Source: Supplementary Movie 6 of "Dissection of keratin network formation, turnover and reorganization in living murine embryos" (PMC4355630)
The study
The authors made a knock-in mouse in which keratin 8, an epithelial intermediate filament protein, carries a yellow fluorescent protein (YFP) tag at its normal gene locus. They use live pre-implantation embryos, among other tissues, to study how keratin is organised in a native epithelium.

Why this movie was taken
It is part of a series of recordings covering successive pre-implantation stages. It shows one homozygous Krt8-YFP embryo, untreated and free-floating in M2 medium at 37°C, filmed from the compacted morula to the transition to the blastocyst stage. There is a single fluorescence panel, displayed with inverted grey levels, so darker means more Krt8-YFP; no other marker is shown. Confocal frames are shown as maximum intensity projections of z-stacks with 1 µm steps covering about half the embryo's depth. Frames were recorded every 15 min; the printed clock runs from 00:00 to 08:15 h. Scale bar 20 µm.

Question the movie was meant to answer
Where in the cells is keratin 8 found during this developmental period, in what form, and do its amount, arrangement or movement change over time?

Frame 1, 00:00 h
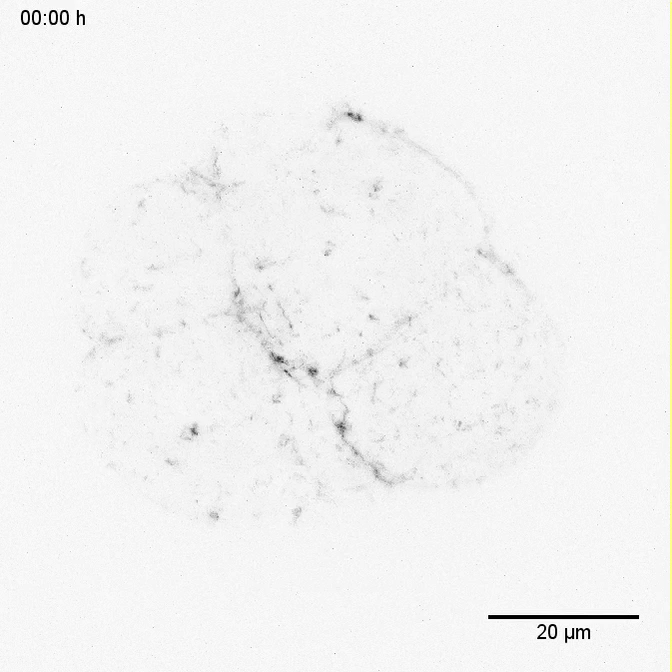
The outer blastomeres of this compacted morula are at an early stage of building a keratin cytoskeleton. After compaction, mouse blastomeres adhere tightly through E-cadherin; outer cells polarise and become trophectoderm, the embryo's first epithelium, while enclosed cells mostly form the inner cell mass. Keratin 8 polymerises only with a type I partner, in embryos mainly keratin 18, and in mature epithelia the filaments anchor at desmosomes and help the sheet bear load. Because the YFP sits on keratin 8 at its own locus, in both alleles, the signal reports the native protein's amount and place. The movie asks how this sparse material changes as the embryo approaches blastocyst stage, when fluid pumping will stretch the outer layer.

At present the cells hold little keratin and no continuous network. They carry scattered specks and short filament pieces through the cytoplasm or cortex, which the projection cannot separate, while the strongest signal lies along some cell–cell borders as beaded lines with dense clumps, and a few thin filaments lie beside them. Other borders are barely marked, so the enrichment is uneven between contacts. The clumps are probably sites where filaments gather or start at nascent junctions, perhaps early desmosomes, but no junction marker is shown to test this.

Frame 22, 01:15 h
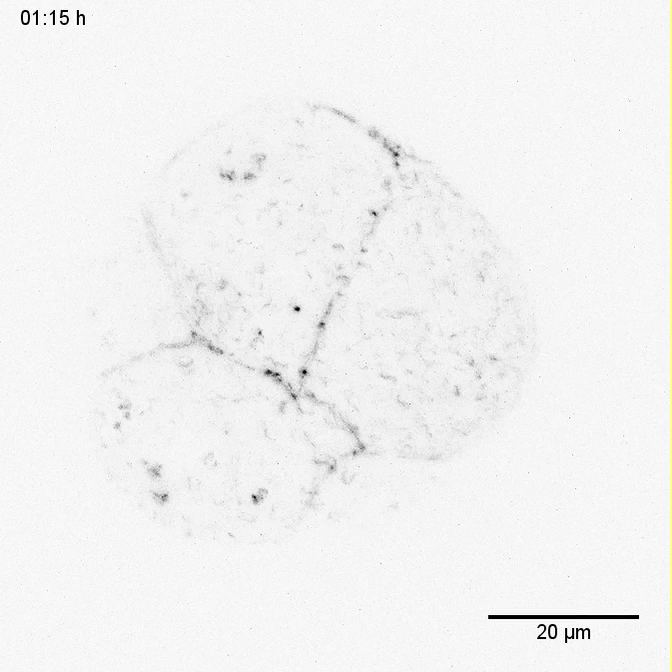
The blastomeres are rearranging their contacts, and keratin 8 becomes more sharply confined to them while its total rises only modestly, by about an eighth. The border between the upper and right cells, faint and incomplete at first, has become a longer beaded line. Near the centre, keratin-marked borders that were loosely arranged and partly separated until about 00:45 meet by 01:00 in a compact junction that is still there at 01:15. Cell movement and tightening of adhesion probably drive this, although rotation of the free-floating embryo could also bring contacts into clearer view.

Some border beads stay in place over several time points, as expected if filaments are held at adhesive sites. By contrast, the thin filaments beside the central border are gone or rearranged within 15–30 min, and the short pieces within cells keep changing pattern. The keratin is therefore mobile and still not a network. Whether pieces travel to the borders or assemble there cannot be resolved at this interval; larger clumps also remain away from contacts.

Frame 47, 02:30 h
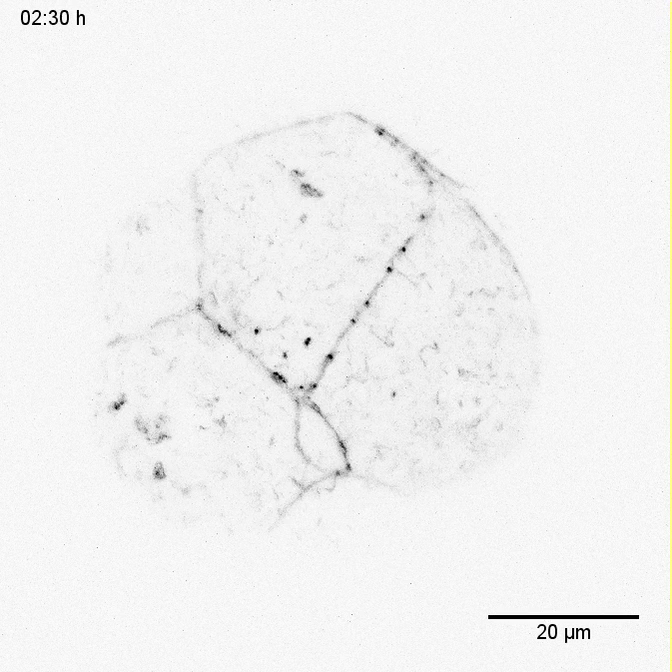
The blastomeres are consolidating keratin at their contacts and adding to it: total signal rises by about a fifth, and the border between the upper and right cells straightens into a thin, continuous line whose distinct dots increase from about four to seven. The upper cell becomes polygonal as its other edges grow more distinct. Rising tension along adherent borders probably straightens them, with the dots perhaps marking filament anchorage at maturing desmosomes. Some newly visible edges may simply have rotated into view.

The compact junction persists, but from 01:30 onward keratin lines below it enclose a lens-shaped area of about 45 µm² that does not grow during this interval. It could be a small exposed cell surface, one tilted contact seen in projection, or a fluid-filled gap; without a membrane or lumen marker, it cannot be called an early cavity.

The cytoplasm still lacks a network. Short pieces keep rearranging, with a few longer, curved filaments in the right cell. Dense clumps persist away from contacts, and one in the upper cell nears the border at 01:45 but remains separate later, so no delivery to the contact is shown.

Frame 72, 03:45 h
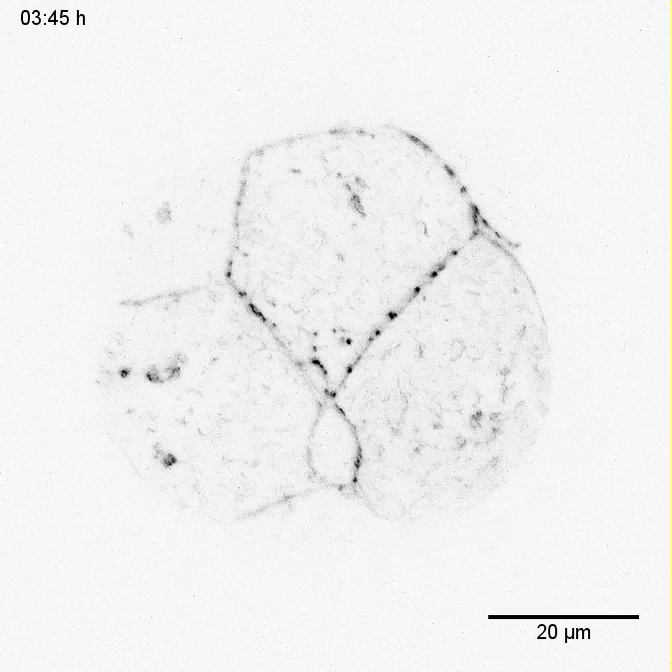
The blastomeres extend keratin anchorage to more of their contacts while the cytoplasm still lacks a continuous network. The upper cell, whose far edges were faint, gains small dots along them, and its border with the right cell carries more and stronger dots from about 03:15. Growing junctional keratin would explain this, although the embryo's gradual turning also brings some edges into better view.

Near the central junction, the border between the upper and lower-left cells separates into two fine lines by 03:30, and a clump that seemed to lie on it now sits beside it. These are probably different depths of a tilted contact, so some clumps I called cytoplasmic may lie on deeper contacts.

The right cell's short filaments keep rearranging, with denser patches by 03:30, a hint of local accumulation. The lower-left cell's large aggregates persist, suggesting slow turnover. The lens-shaped area rounds and, from 02:45, enlarges step by step, from about 42 to 57 µm². A gap filling with fluid would do this, but so would a tilted surface turning to face the viewer, so cavitation remains unproven.

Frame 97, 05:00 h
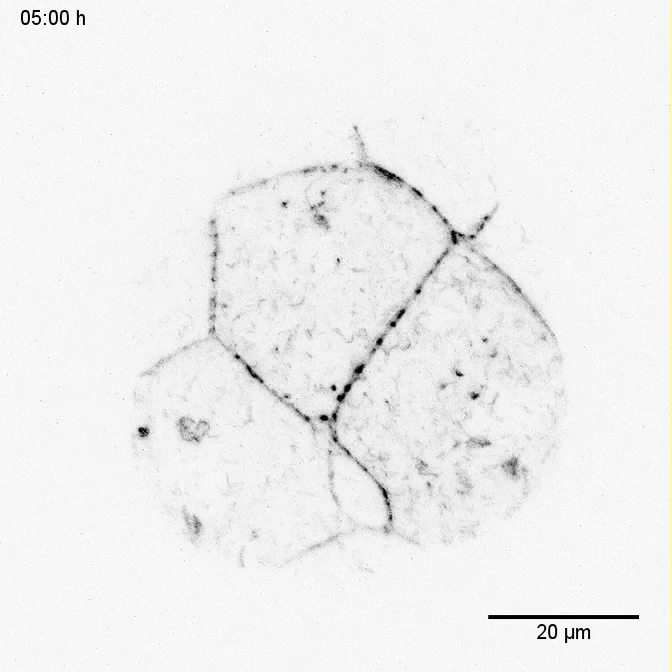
The blastomeres are now adding keratin at their contacts and also inside the cells, and total signal rises by about a third. The upper–right border carries stronger, more closely spaced dots from about 04:15, and by 05:00 some near the central junction form a tight row. Short, wavy filaments become easier to see in the upper and right cells from about 04:30, a few of them near borders. New synthesis and filament elongation could explain both, with the dots as likely anchorage sites, though the embryo turns noticeably between 04:45 and 05:00 and brings new edges into view.

In the upper cell's lower corner, scattered clumps become fewer and lie closer to the border by 05:00. They may be merging and joining it, but a tilting contact would look similar.

The lower-left cell's largest aggregate loosens into a pale ring while a compact dot beside it persists, so the slow turnover I suggested does not hold for every aggregate. The lens-shaped area lengthens and skews as the embryo turns, but its area stays near 55–60 µm², so its earlier enlargement has stopped, which weakens the cavity reading.

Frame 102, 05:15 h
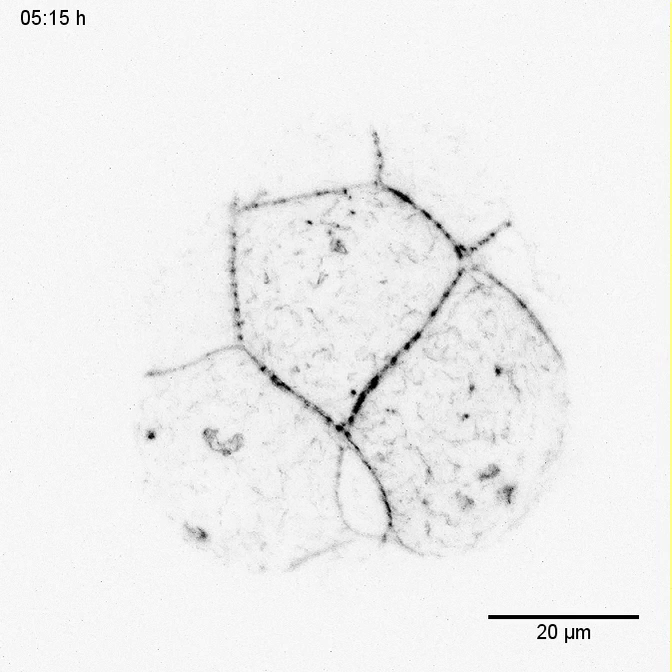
The blastomeres are packing keratin more densely along their strongest contact. Near the central junction, the row of dots on the upper–right border has become thick, almost continuous bars, while dots farther along stay separate. Filaments probably bridge or bundle between neighbouring anchorage sites, but the embryo turned again, and viewing the contact more edge-on would also merge dots in projection. One dot in the upper cell still sits just off this border, so not all the nearby clumps have joined it; another, which lay between the borders at 05:00, now coincides with the junction.

The upper cell's top-left border straightens from an arc, consistent with tension or the turn. Short, wavy filaments remain plentiful in the upper and right cells without linking into a network. The lower-left cell's pale ring opens into a horseshoe, so this aggregate is still remodelling. The lens-shaped area regains a smooth, closed outline at an unchanged size of about 60 µm², so its skewed shape at 05:00 was a matter of form or viewing angle; this does not settle whether it is a cavity.

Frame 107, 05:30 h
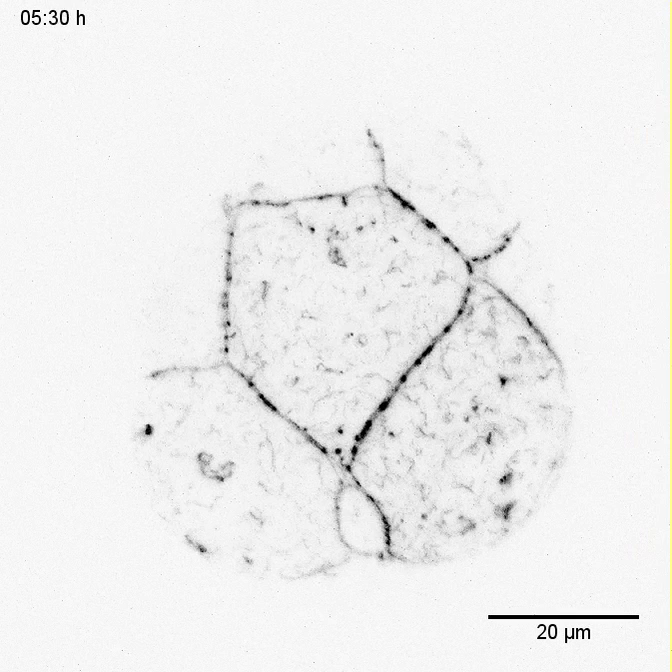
The blastomeres keep their keratin concentrated at contacts, and its average strength along the upper–right border is unchanged, but its spacing shifts. Near the central junction, where signal falls slightly, the thick bars resolve again into shorter bars and dots; farther along, where it rises, dots persist in a continuous line, consistent with stable anchorage. A small change in viewing angle or redistribution between neighbouring sites would explain this better than loss. Two compact dots now sit clearly inside the angle between the borders, so the clump I placed at the junction had probably only overlapped it in projection; fusion with the contact is not supported.

The upper cell shows a larger face, about 800 µm², its lower corner reaching farther between its neighbours, while the lens-shaped area shortens and loses about a fifth of its size. The cell may be spreading and flattening, as trophectoderm does, but continued turning could produce both changes. The upper–right border now bends near its outer end, so it is not simply straightening under tension.

Short, wavy filaments are somewhat clearer in the right cell, still unlinked. The lower-left cell's horseshoe persists, its remodelling slower than that of the fine filaments.

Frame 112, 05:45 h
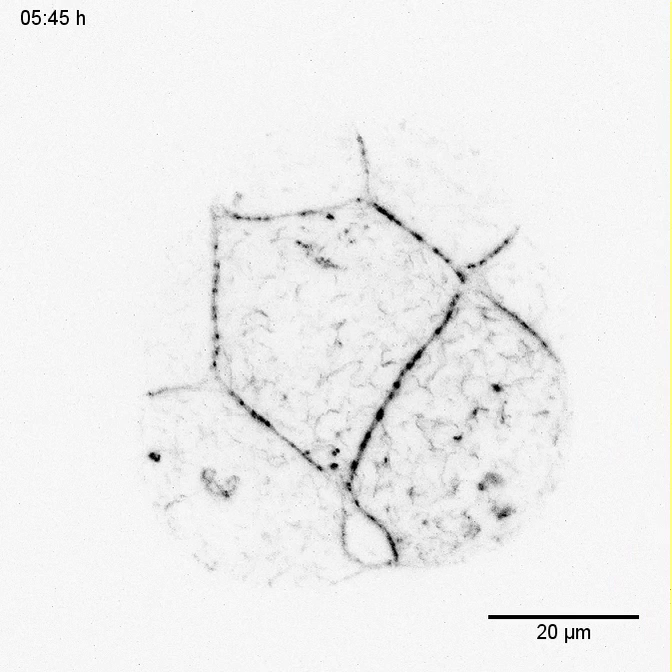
The blastomeres are extending their internal keratin while the junctional pattern holds. The upper and right cells now contain longer wavy filaments, a few ending close to the upper–right border, although they still do not link into a network. Elongation or end-to-end joining of short pieces would explain this, but a slight change in viewing depth could also expose longer stretches.

The bars and dots along that border persist while its outer bend flattens, so the bend was transient or a matter of viewing angle. The paired dots inside the upper cell's corner also persist, the upper one now resolving into a doublet; they are stable but still not joined to the contact.

Other aggregates change shape faster: the upper cell's loose patch becomes an oblique streak, and one patch in the right cell loosens, whereas the lower-left cell's horseshoe persists. The lens-shaped area becomes a teardrop and shrinks by about another fifth as it nears the embryo's rim, the opposite of what an expanding cavity would show, although foreshortening could account for it.

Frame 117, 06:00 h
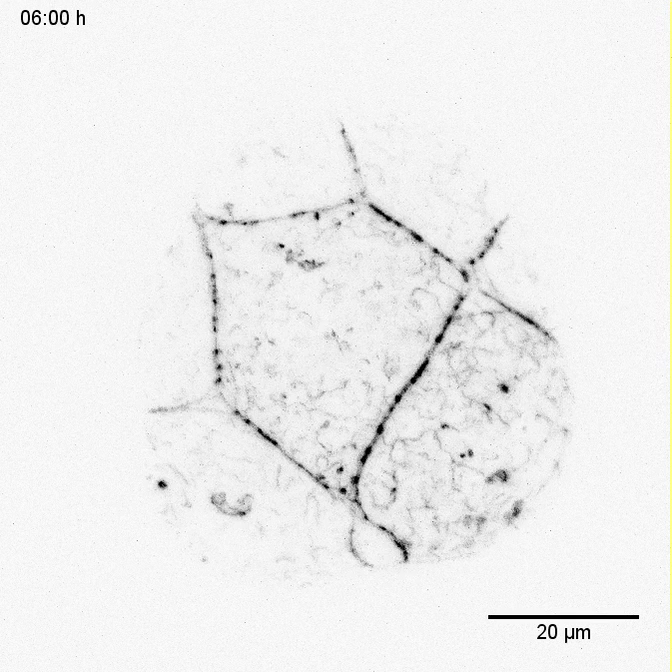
The right cell is now linking its cytoplasmic keratin into longer filaments, the clearest step toward a network so far. One wavy filament runs from beside a dot on the upper–right border to a clump deep in the cell, and another crosses the corner between two borders. At 05:45 these areas held mostly separate pieces. Filaments probably elongate and join end to end, with contact dots as possible anchorage or growth sites, although overlap in projection can mimic linkage.

The upper cell lags: it gains curled filaments near its corners, but its middle still holds mostly short fragments. Its outline widens and its lower corner moves down, consistent with spreading or further turning.

The bars and dots along the borders persist, so the internal gain does not visibly deplete junctional keratin. The doublet in the upper cell's corner now appears as one dot, and its partner lies closer to the junction without clearly joining. The lower-left horseshoe flattens into a crescent. The teardrop rounds slightly, without clear expansion.

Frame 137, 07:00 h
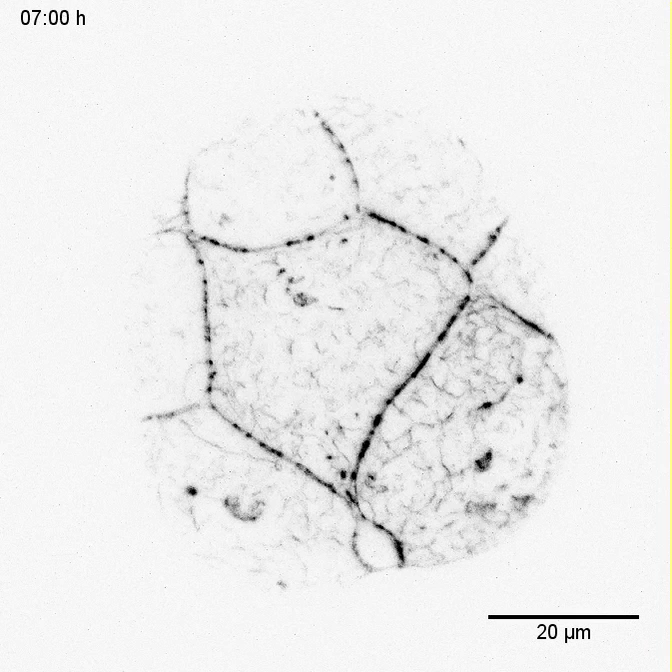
The right cell keeps building its keratin meshwork, with branched stretches reaching the upper–right border by 07:00. The particular long filaments seen at 06:00 have rearranged, so those links were short-lived even as connectivity grew. From 06:15, a tangle of fine filaments also curves beneath this cell's upper corner, probably a local bundle near the contacts, though a tilted border could add lines there.

The upper cell lags but starts to follow: from about 06:45 longer strands appear near its edges, and by 07:00 a few rise from its lower corner and others run inward from its lower-left border, while its middle still holds short, separate pieces. Its loose streak breaks up into a compact clump and a few specks. Border dots keep their spacing from one time point to the next, consistent with anchored keratin turning over more slowly.

Above it, a neighbour with very little internal keratin comes into view and its shared border bows into the upper cell, most clearly by 06:45–07:00. The neighbour may be rounding up or under higher pressure, but turning contributes. Cells evidently differ in keratin build-up, at least at the depths imaged. The teardrop stays small, near 31 µm².

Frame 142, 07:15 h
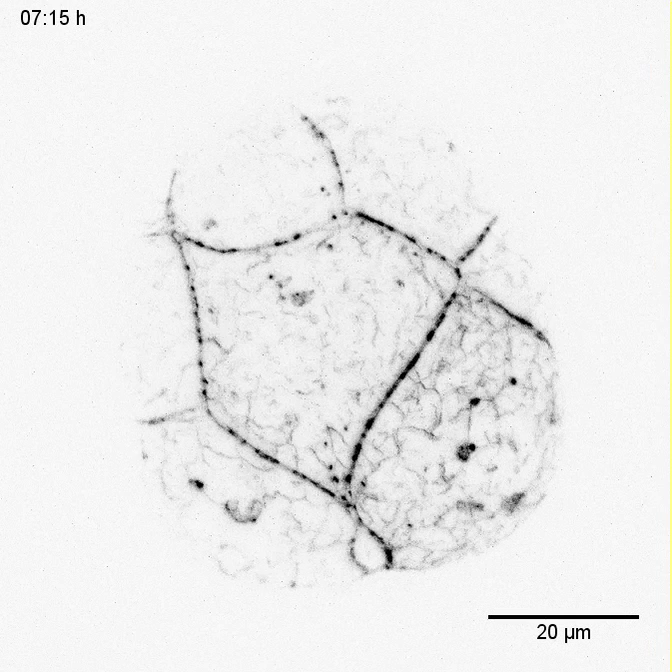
The upper cell, which had lagged, goes on building longer filaments from its edges inward. The few edge strands present at 07:00 are joined by more: wavy strands run inward from its left and lower-left borders, the fan from its lower corner is clearer, and curved strands line its right-hand corner, while its middle stays fragmentary. Border-anchored keratin probably seeds or captures growing filaments; in later blastocysts of this mouse line, keratin particles arise beside border puncta, elongate and fuse into the network (PMC7010626). Strands lying just beneath a sloping contact would also appear here. The border dots and bars persist, so this growth does not visibly draw down the junctional pool.

The right cell's meshwork becomes more looped, with thicker curved filaments close to the shared border. One compact aggregate is now joined to the largest one by a thin, straight filament, so aggregates may be tied into the network. The lower-left cell also shows more wavy filaments, and a faint strand runs between its isolated dot and its horseshoe aggregate.

The pale upper neighbour gains only faint pieces, so cells still differ. The teardrop shrinks further as it is carried to the rim.

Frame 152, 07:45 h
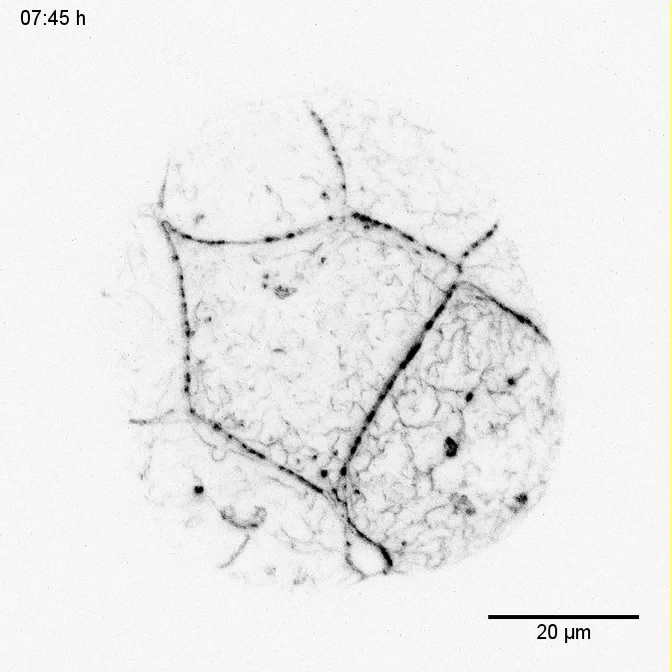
The right cell's keratin is maturing into a true meshwork, while the upper cell builds one from its lower corner. By 07:45 the right cell's wavy filaments join into loops and branches across much of the cell, including a rounded loop beside the shared border. Its largest aggregate spreads irregularly at 07:30, then compacts with a filament leading away from it. The thin link between two aggregates at 07:15 is gone by 07:30, so such ties turn over quickly.

In the upper cell, strands along the left border proved short-lived, but those in the lower corner multiply and interlock around the dots there. The middle remains fragmentary, which supports growth or capture near contacts.

The upper–right border straightens and the upper cell widens as its left border shifts outward, consistent with rising tension and flattening, though turning could contribute. Border dots and bars persist. At the lower junction, keratin separates into several fine strands, perhaps a contact seen more obliquely. The teardrop lengthens slightly, still not evidence of a cavity.

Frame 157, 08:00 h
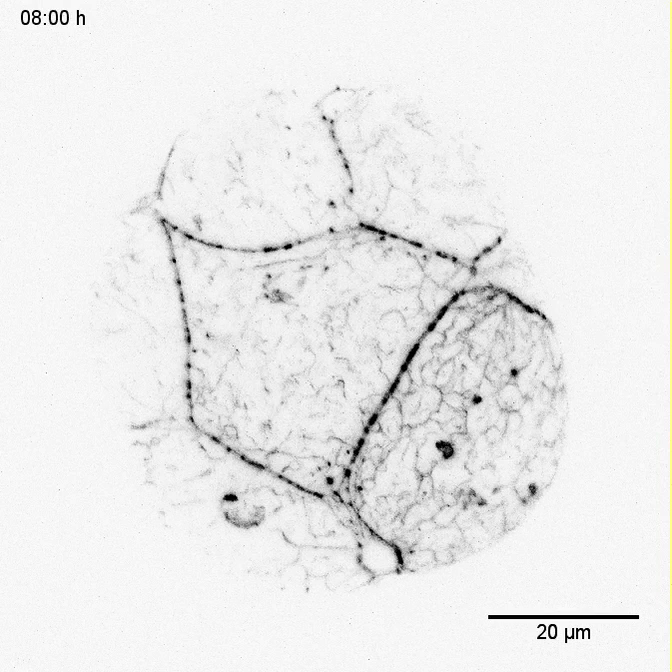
The right cell now carries a keratin meshwork across nearly its whole imaged surface: loops join into polygonal meshes, and filaments fan inward from its upper corner. The rounded loop beside the shared border persists, so some connections last at least 15 minutes. The tie to the largest aggregate does not, and that aggregate now sits in a nearly filament-free patch. Ongoing elongation and joining probably build this mesh.

The cell's upper corner rounds, and the shared border bows slightly into the upper cell, so the straightening at 07:45 was not lasting evidence of tension. Higher pressure in the right cell, rounding ahead of division, or turning could explain this.

The upper cell gains long strands parallel to its top and lower-left borders and another from its right-hand corner, supporting edge-first growth. Its pale neighbour shows more short pieces.

The lower-left cell now carries a long filament running from beside the teardrop into its interior. Its isolated dot, about 4 µm from the horseshoe at 07:45 with a faint strand between them, now lies 1–2 µm from the tip. It may have moved along that strand, but turning of two structures at different depths would also close the gap. The teardrop rounds without clear enlargement.

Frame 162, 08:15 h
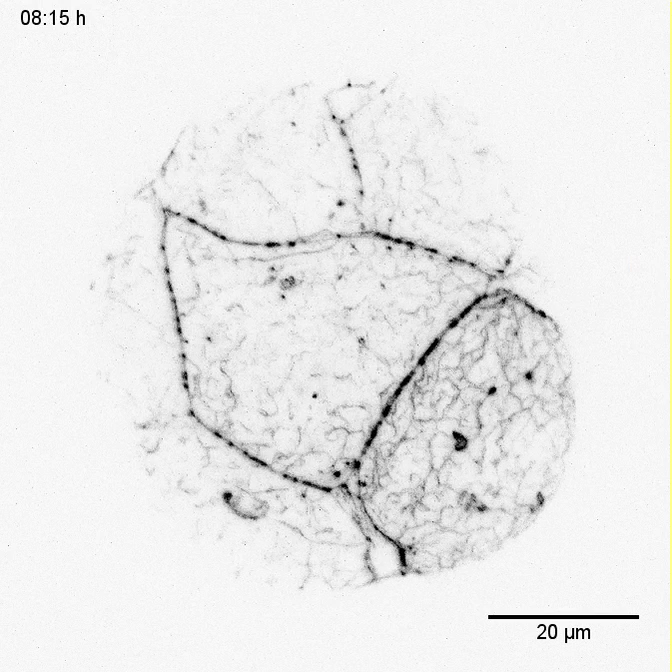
The right cell keeps its keratin meshwork while rebuilding it. The rounded loop beside the shared border has given way to a tangle of smaller loops, and longer strands now cross the cell's interior, some ending at its two compact aggregates. Individual links therefore turn over within 15 minutes while the mesh as a whole persists, probably through continued breaking, elongation and rejoining. Its border still bows outward; rounding before division is one possible reason.

The upper cell adds curled filaments in its lower corner, and the strand beneath its top border persists, supporting edge-first growth. Its middle remains fragmentary, though a compact dot appears there. The cell's face widens to nearly 1,000 µm², consistent with flattening, but the embryo is also turning.

The lower-left cell's dot now coincides with the tip of the horseshoe, though overlap at different depths would look the same, so attachment is not shown. The teardrop narrows and stays far smaller than at 05:00, so this recording never demonstrates a growing cavity. Since 00:00, visible keratin has risen about fourfold and gone from beaded contacts and specks to contact-anchored networks that build at different rates in neighbouring cells.

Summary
The outer blastomeres of this embryo build a keratin 8 cytoskeleton in two overlapping steps, first at cell–cell contacts and then through the cell interior. At 00:00 they hold only specks, short filament pieces and unevenly marked borders. By 03:45 keratin forms thin lines studded with dots along most visible contacts, probably where filaments attach at desmosomes; in this mouse line such dots lie with desmosome markers (PMC9751397). On the upper–right border the dots rise from about four at 01:15 to about ten by 04:30, then mainly thicken into bars by 05:15 while short, wavy filaments multiply inside the cells. From about 06:00 the right cell links these pieces, and by 08:00 it has a meshwork across nearly its whole imaged surface. The upper cell follows from about 06:45–07:00, mainly near its borders, and its middle remains fragmentary at 08:15. Individual filaments rearrange within 15–30 minutes while border dots and the overall mesh persist. In mature epithelia such junction-anchored networks help cells bear load, so this one may prepare the trophectoderm for cavity pressure. No cavity is demonstrated: the lens-shaped area reaches about 60 µm² by 05:00, then shrinks to less than half.

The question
The movie answers the question largely. Keratin 8 lies at cell–cell contacts as dots, bars and lines, and inside cells as aggregates, short pieces and, later, networks. Its visible amount rises continuously, about twofold by 04:45 and fourfold by 08:15. Part of this comes from surfaces turning into view, and the strongest dots saturate the display, so the factor is approximate. Its arrangement clearly shifts from scattered pieces to a border-linked mesh, most fully in the right cell, where filament length per area rises nearly fourfold from 03:45 to 08:15. Movement is less clear: border dots keep their pattern between time points while fine filaments change, but 15-minute intervals, projection and embryo turning prevent tracking of transport or assembly.

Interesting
First, neighbouring cells build networks at different rates: at 08:15 the right cell has a dense mesh, while the upper cell and its upper neighbours hold far less. Supplementary Movie 10, which continues this embryo, points to cell-cycle timing as one possible reason: the right cell's mesh gives way to diffuse signal as it enters mitosis by 08:45, whereas the upper cell first extends its own network and does so at about 09:30. Differences in polarity or trophectoderm commitment remain possible. I am confident of the difference at the imaged depths, but not of its cause. Cell-cycle reporters with CDX2 and polarity markers, in full-depth stacks, would test it.

Second, contact enrichment precedes the mesh. In the upper cell, long filaments near the borders increase about threefold from 06:30 to 08:15 while its middle shows no sustained gain. Junctions may nucleate or capture keratin; in later blastocysts of this mouse line, particles appear beside border puncta, elongate and fuse (PMC7010626). The order is fairly secure here, the mechanism not resolved. Faster imaging with a desmoplakin marker, photobleaching and desmoplakin depletion would test it at this stage.

Third, large aggregates persist but reshape; the lower-left one goes from ring (05:00) to horseshoe (05:15). A nearby dot, joined to it by a faint strand at 07:15–07:45, overlaps its tip at 08:15, but the continuation shows them apart again at 08:30, so fusion is not supported. They could be keratin reserves, unpaired or misfolded protein, or a tag effect. Reshaping is clear, function unknown. Photoconversion, keratin 18 co-labelling and antibody staining of untagged embryos would help.

